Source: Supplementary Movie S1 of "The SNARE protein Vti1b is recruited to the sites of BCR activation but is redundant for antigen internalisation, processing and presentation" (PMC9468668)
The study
The authors examine where Vti1b, a protein of the vesicle fusion machinery, is located in B lymphocytes and whether it has a function when the B cell receptor (BCR) is activated by antigen.

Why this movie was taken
It is a live-imaging follow-up to fixed-cell images of soluble antigen uptake. A20 D1.3 cells (a mouse B cell line with a transgenic IgM BCR) express GFP-tagged Vti1b. They were labelled on ice with fluorescent anti-IgM antibody (anti-IgM-FIP-647), which binds the BCR and stands in for antigen, then put on poly-L-lysine coated dishes at 37 °C for 10-15 min. A quencher was then added, so that the antigen signal reports internalised antigen. Three panels, left to right: Vti1b (magenta), internalised antigen (cyan), merge. Spinning disk confocal, one plane every 5 s; the printed clock runs from 900 to 1080 sec (its zero point is not stated). Scale bar 5 µm.

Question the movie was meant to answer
How are the Vti1b and internalised antigen signals distributed in the living cell, and how do they behave relative to each other over time?

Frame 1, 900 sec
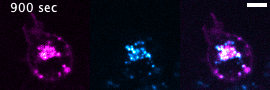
This B cell has already internalised much of its antigen and gathered it in the cell interior. Normally, antigen binding crosslinks the BCR, and receptor and ligand are endocytosed together and carried through early and late endosomes, where antigen is processed for loading onto MHC class II. Each fusion step needs matching SNAREs to zip two membranes together. In other cells Vti1b, a Qb-SNARE, works in late endosomal fusion and in traffic between the Golgi and endosomes. The movie asks whether it lies on the antigen's route, and whether the two signals stay together as vesicles move.

Vti1b is concentrated in a compact cluster beside a dark region that is probably the nucleus, consistent with endosomes and Golgi membranes gathered near the microtubule-organising centre. Antigen vesicles are packed into the same cluster, many overlapping Vti1b, though several at its edge carry little. Separate Vti1b compartments lie near the cell cortex; a few contain antigen, while the largest has little itself but touches an antigen-positive spot. Faint Vti1b also traces the plasma membrane and its thin protrusions, perhaps partly because the tagged protein is overexpressed. Overlap in one optical plane cannot distinguish a shared membrane from tightly packed neighbours, so joint movement will be the better test.

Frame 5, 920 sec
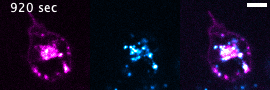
The B cell's peripheral Vti1b compartments are dynamic, and one now holds bright antigen. The largest, beside the probable nucleus, showed only a dim antigen haze at 900-905 sec, next to a small antigen-positive neighbour. By 910 a distinct antigen signal lies within it, strengthening at 915 and persisting at 920, while the compartment changes from rounded to elongated. No antigen vesicle is seen arriving: the neighbour stays separate and shifts more than 1 µm toward the central cluster by 915. With the earlier haze, this favours an antigen-rich part moving into the focal plane, although docking or fusion from above or below, a step a SNARE could serve, would look the same. A smaller cortical Vti1b spot across the nucleus also overlaps antigen by 920.

The central cluster holds its position to within about half a micrometre while its edges remodel. On the side facing the large compartment, a lobe carrying both signals extends and then rounds up with them still together, which favours shared or attached membranes over chance overlap. On the opposite edge, an antigen vesicle with little Vti1b separates from the cluster, so the association is not universal.

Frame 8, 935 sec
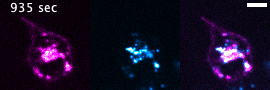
The B cell's central antigen pool keeps exchanging contacts with its surroundings. The antigen vesicle that had left the cluster stays apart until 930 sec, when a small antigen spot appears in the gap. By 935 a continuous antigen-rich arm, with weaker Vti1b, joins it to the cluster, so the separation was temporary. Tethering or fusion could explain this, as could vesicles crowding together below the resolution limit.

On the opposite side, the lobe carrying both signals stretches toward the large peripheral compartment, and faint antigen nearly bridges them at 930 before the gap clears again. This looks like a brief contact, with no clear transfer of cargo. The compartment keeps its antigen throughout, biased toward the cluster, while Vti1b extends beyond it toward the cortex. That suggests separate domains or two attached organelles rather than one uniformly mixed membrane.

The cortical Vti1b spot across the nucleus keeps its antigen through 930, then the antigen dims while Vti1b remains; movement out of focus could contribute.

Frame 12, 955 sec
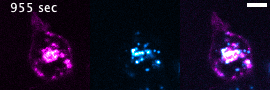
The peripheral Vti1b compartment appears to release antigen as well as hold it. At 940 sec an antigen-rich bulge with little Vti1b sits on its inner side; it elongates, separates by 950 and lies well clear by 955, having moved roughly 2 µm in 15 s. Directed motor transport is plausible. This could be fission of an antigen-rich domain or detachment of a docked vesicle. It now overlies the dark region, so if that is the nucleus, the vesicle must be in cytoplasm just above or below it, or in a nuclear fold.

On the cluster's far side, the antigen arm draws in by 940 and stays merged, favouring stable tethering or fusion. The lobe facing the compartment keeps Vti1b but loses much of its antigen, so their shared movement was only temporary. Two small antigen vesicles near the cortex also carry little Vti1b.

Meanwhile the thin protrusion gives way to a broad, Vti1b-faint, antigen-poor membrane ruffle, probably actin-driven.

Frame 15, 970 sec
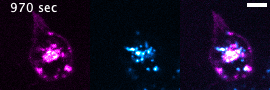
The B cell's central antigen pool is sending material outward again. The antigen-rich corner on the far side of the cluster bulges at 965 sec and by 970 is an arm about 2 µm long pointing toward the cortex. Vti1b is weak along it, at its tip only about a third of the cluster's average, and antigen dominates. Microtubule motors could be pulling out a tubule, though a row of vesicles would look similar. This renewed extension favours reversible remodelling over one lasting merger. Near the opposite cortex, the two antigen vesicles come together at 960, form a chain with the cluster's edge at 965, and leave the cortex by 970, suggesting inward transport.

The large peripheral compartment reorients, yet antigen ends up on its inner side and Vti1b toward the cortex. The two halves therefore travel together without mixing, supporting linked domains or attached organelles. The antigen vesicle it released now barely moves, so its fast run was brief. Across the probable nucleus, strung-out Vti1b compartments gather into a compact group with little antigen, only a faint spot on the side facing the cluster by 970. At least one of them had carried antigen until about 945, so these membranes are not off the antigen route: cargo may have left, or its antigen-rich part may lie out of focus.

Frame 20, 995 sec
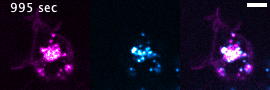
The B cell pulls its antigen arm back into the central cluster, and the retracted part now carries both signals. Between 970 and 975 sec the arm shortens, and by 980 it has rounded into a lobe in which Vti1b has risen from about a third of the cluster's average to nearly equal it; both then stay together to 995. Fusion with a Vti1b-bearing compartment would explain this, as would Vti1b membranes packing closely around it. It again supports reversible remodelling, and shows that the Vti1b signal at an antigen-rich structure can change within seconds.

The large peripheral compartment keeps bright antigen until 985, then fades to a diffuse patch by 990 while Vti1b remains. Cargo may have spread or left, but focal drift of the antigen-rich half is equally possible. The vesicle it released picks up Vti1b gradually from 975, and the two signals shift about 0.5 µm together by 995. Across the probable nucleus, the faint antigen spot on the inner side of the gathered Vti1b group brightens steadily to 995, so that group is holding antigen too.

At the surface, the ruffle gives way to thin, branched protrusions, and a separate filopodium-like process appears at 980 and lengthens.

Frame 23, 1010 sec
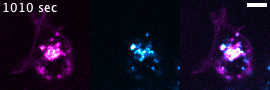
The B cell now shows both joint and independent movement of its two signals. Near the cortex above the cluster, a small vesicle carries Vti1b and antigen slightly offset at 995 sec; they overlap by 1000 and then shift about 1 µm together by 1010, as expected for a shared or firmly attached compartment. The rounded lobe formed from the retracted arm also keeps both signals as a narrow gap opens between it and the cluster at 1010, suggesting it is starting to detach, although a thin connection could be unresolved. Keeping strong Vti1b while standing apart argues that the protein belongs to the lobe and is not just the cluster's glow behind it.

By contrast, the vesicle released earlier loses most of its Vti1b between 995 and 1005, after about 20 s of moving with it. Its antigen dims at 1005 and is sharp again at 1010, so it may also be drifting through the focal plane. The large peripheral compartment loosens, with an antigen-bearing extension toward the cluster, and by 1010 is a faint string around the probable nucleus. This could be tubulation, fragmentation or partial loss of focus. The Vti1b group across the nucleus keeps its antigen spot, while other Vti1b membranes around the nucleus remain mostly antigen-poor.

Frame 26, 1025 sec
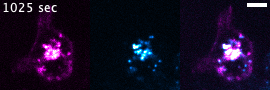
The B cell's central cluster takes back the lobe that seemed ready to leave, but the two signals do not reconnect alike. The gap is still visible at 1015 sec; by 1020 Vti1b links lobe and cluster, and at 1025 they adjoin, so the separation was not lasting. The lobe's antigen stays nearly walled off from the cluster's antigen throughout. This fits Vti1b-bearing membrane bridging or crowding between two antigen stores better than a full mixing of their contents, and a persistent thin connection remains possible.

The small cortical vesicle proves less uniform than it looked: at 1015 its antigen resolves into two spots, one under Vti1b and one beside it. They stay within about 1 µm and end as an elongated antigen signal offset from Vti1b, more like attached compartments or domains than one mixed membrane, though fission is possible. Above the cluster, separate Vti1b and antigen spots gather into an arch by 1025, probably by clustering or tubulation. Beside the probable nucleus, another Vti1b-antigen pair, offset at 1020, overlaps at 1025. Antigen vesicles across the nucleus still carry little Vti1b.

At the surface, a thin process gives way to a faint, broad sheet, probably through actin remodelling.

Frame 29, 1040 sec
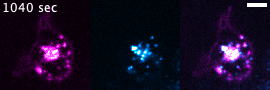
The B cell delivers an antigen vesicle to the Vti1b compartment across the probable nucleus, the group that gathered there earlier, while the formerly largest compartment on the other side remains dispersed. The vesicle, which overlapped Vti1b at 1025 sec, travels about 1.6 µm in 10 s, probably on microtubules. A Vti1b spot trails it at 1030 and is left behind, so that overlap did not mean one stable shared membrane. The receiving compartment already held a fainter antigen spot on its cluster-facing side. At 1030 the two antigen signals are separate; at 1035 they form one brighter spot at the old position. By 1040 antigen also reaches into the compartment, but most still sits about 1 µm from its Vti1b peak. This fits docking beside, or merging with, the resident antigen spot; fusion is unproven.

Above the cluster, the arch breaks up. Its Vti1b-rich end stretches outward at 1035, and by 1040 two compartments, each carrying both signals, lie about 1.7 µm apart. Fission or separation of clustered vesicles could explain this. The small cortical pair stays together and overlaps more by 1040, supporting firm attachment. The recaptured lobe remains joined to the cluster, while several antigen vesicles on the far side of the probable nucleus still carry little Vti1b.

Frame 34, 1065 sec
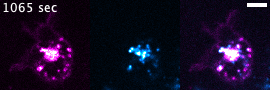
The B cell keeps the delivered antigen against the Vti1b compartment across the probable nucleus without fully mixing the two. The antigen peak lies about 0.9 µm from the Vti1b peak at 1045 sec and about 0.5 µm from 1050 to 1065, always on the side facing the cluster, while the two overlap more broadly as the compartment tightens. This supports stable docking or an antigen-rich domain; fusion is possible, but close contact explains it as well.

The recaptured lobe keeps about the same reach from the central cluster, but its neck fills with Vti1b, so that by 1065 it is a continuous two-signal arm. Above the cluster, the inner of the two separated compartments touches the cluster at 1050 and stands apart again by 1055. Antigen shifts around the outer one but stays with it, suggesting attached domains. The small cortical pair, however, loses its antigen by 1055 while Vti1b remains, so firm attachment is less certain; separation or focal loss could explain this. A vesicle over the probable nucleus, antigen-rich at 1040, now overlaps Vti1b.

At the surface, a branched, antigen-poor protrusion grows beside the persistent process, probably through actin assembly.

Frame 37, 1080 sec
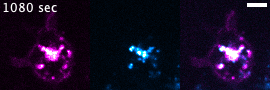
The B cell ends the movie by linking another compartment to its central cluster. The neighbouring compartment carrying Vti1b and antigen makes contact at 1070 sec, stands apart again at 1075, and by 1080 forms the end of a two-signal arm about 2 µm long. Fusion, tubulation or close docking could explain the final link, but the repeated touching shows how reversible such contacts are. The opposite arm persists, and a Vti1b spot with little antigen abuts its tip by 1080.

The compartment that received the antigen vesicle again shows antigen clearly at its edge at 1070-1075. The signals overlap more at 1080, but their peaks are still about 0.5 µm apart, and both have moved toward the cluster together since 1065. This favours a docked vesicle or persistent domain over complete mixing. Near the cortex, two Vti1b compartments merge into one elongated signal, with antigen confined to one end.

Overall, Vti1b concentrates where antigen gathers, and the two overlap somewhat more in the central region at the end than at the start. The signals often move together, but many contacts are reversible and some antigen vesicles have little Vti1b. That places Vti1b along the antigen route without showing that it drives fusion. At the surface, the branched protrusion withdraws.

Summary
After the BCR binds antigen, the B cell internalises both and sorts them through endosomes, where SNAREs pair membranes for fusion. By 900 sec this cell had already gathered much of its antigen in a central, Vti1b-rich cluster beside the probable nucleus, and the cluster stayed within about 1 µm of that place until 1080. Its edges kept remodelling: an antigen-rich arm extended by 970, then rounded by 980 into a lobe carrying both signals. That lobe stood apart at 1010-1015, rejoined by 1025 and became a continuous two-signal arm by 1065; a second arm formed by 1080.

Two peripheral Vti1b compartments, on opposite sides of the probable nucleus, behaved differently. The larger showed bright antigen from 910, with no vesicle seen arriving, shed an antigen-rich vesicle (940-955), then dispersed by 1010. The other gathered by 970, built up an antigen spot, and received a vesicle beside it (1025-1035). Runs of about 2 µm in 10 s suggest microtubule motors. Meanwhile, the surface protrusions changed shape repeatedly. Single-plane imaging cannot separate fusion from docking or focal movement.

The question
The movie answers the question partly. Distribution is fairly clear: both signals concentrate in the central cluster throughout (900, 955, 995, 1040, 1080), while Vti1b also marks faint plasma membrane and antigen-poor peripheral compartments, and some antigen vesicles carry little Vti1b. Behaviour is mixed. The signals move together in the cluster's lobe (980-1025) and, for about 20 s, in a small vesicle (975-995), but they separate at 940-955, 995-1005 and 1025-1035. Overlap is high and rises modestly: the share of bright antigen area with little Vti1b falls from about 13% at 900-955 to 6% at 1020-1080, mainly through the central region. Vti1b therefore lies along part of the antigen route, with many reversible contacts. In other cells Vti1b is found mainly on late endosomes and lysosomes (PMC9682837), and with the same antigen assay vesicles often travel with Rab5 or Rab7 (PMC8755761), so these are probably endosomes. One cell, one plane and 5 s intervals cannot establish shared membranes, and without removing Vti1b the movie says nothing about its function.

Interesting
1. The same edge of the cluster gives two contrasting results. Antigen drawn in at 940 overlapped Vti1b but came out again at 970 with only about a third of the cluster's Vti1b, so that overlap was probably proximity. Antigen drawn in at 975-980 kept about 80% of the cluster's Vti1b when it stood apart at 1010-1015, so it had probably acquired Vti1b-bearing membrane, by fusion or tight attachment. I am moderately sure of the difference, but unsure of the mechanism. Fast volumetric super-resolution with Rab5, Rab7 and LAMP1 markers, then Vti1b depletion, would test this.

2. Antigen and Vti1b often sat side by side in compartments that moved together (955-970, 1050-1080), with peaks about 0.5 µm apart in the later case. This could mean membrane domains or docked organelles. The two channels align in the cluster to within about 0.2 µm at those later times, so misregistration is unlikely to explain it there. Multicolour bead calibration and correlative electron microscopy would distinguish these.

3. The rise in overlap was confined to the central region; the periphery stayed level. Maturation of antigen endosomes toward Vti1b-bearing membranes would do this, but tighter packing or a focal change would too, and part of the rise does reflect the two signals filling a more similar shape. In B cells, antigen can enter peripheral processing endosomes early, before the classical perinuclear compartments gather at about 30-60 min (PMC10649364). If this clock counts from warming, the cell is caught early in that gathering. Volumetric imaging of many cells from 5 to 60 min would show whether overlap rises with time.

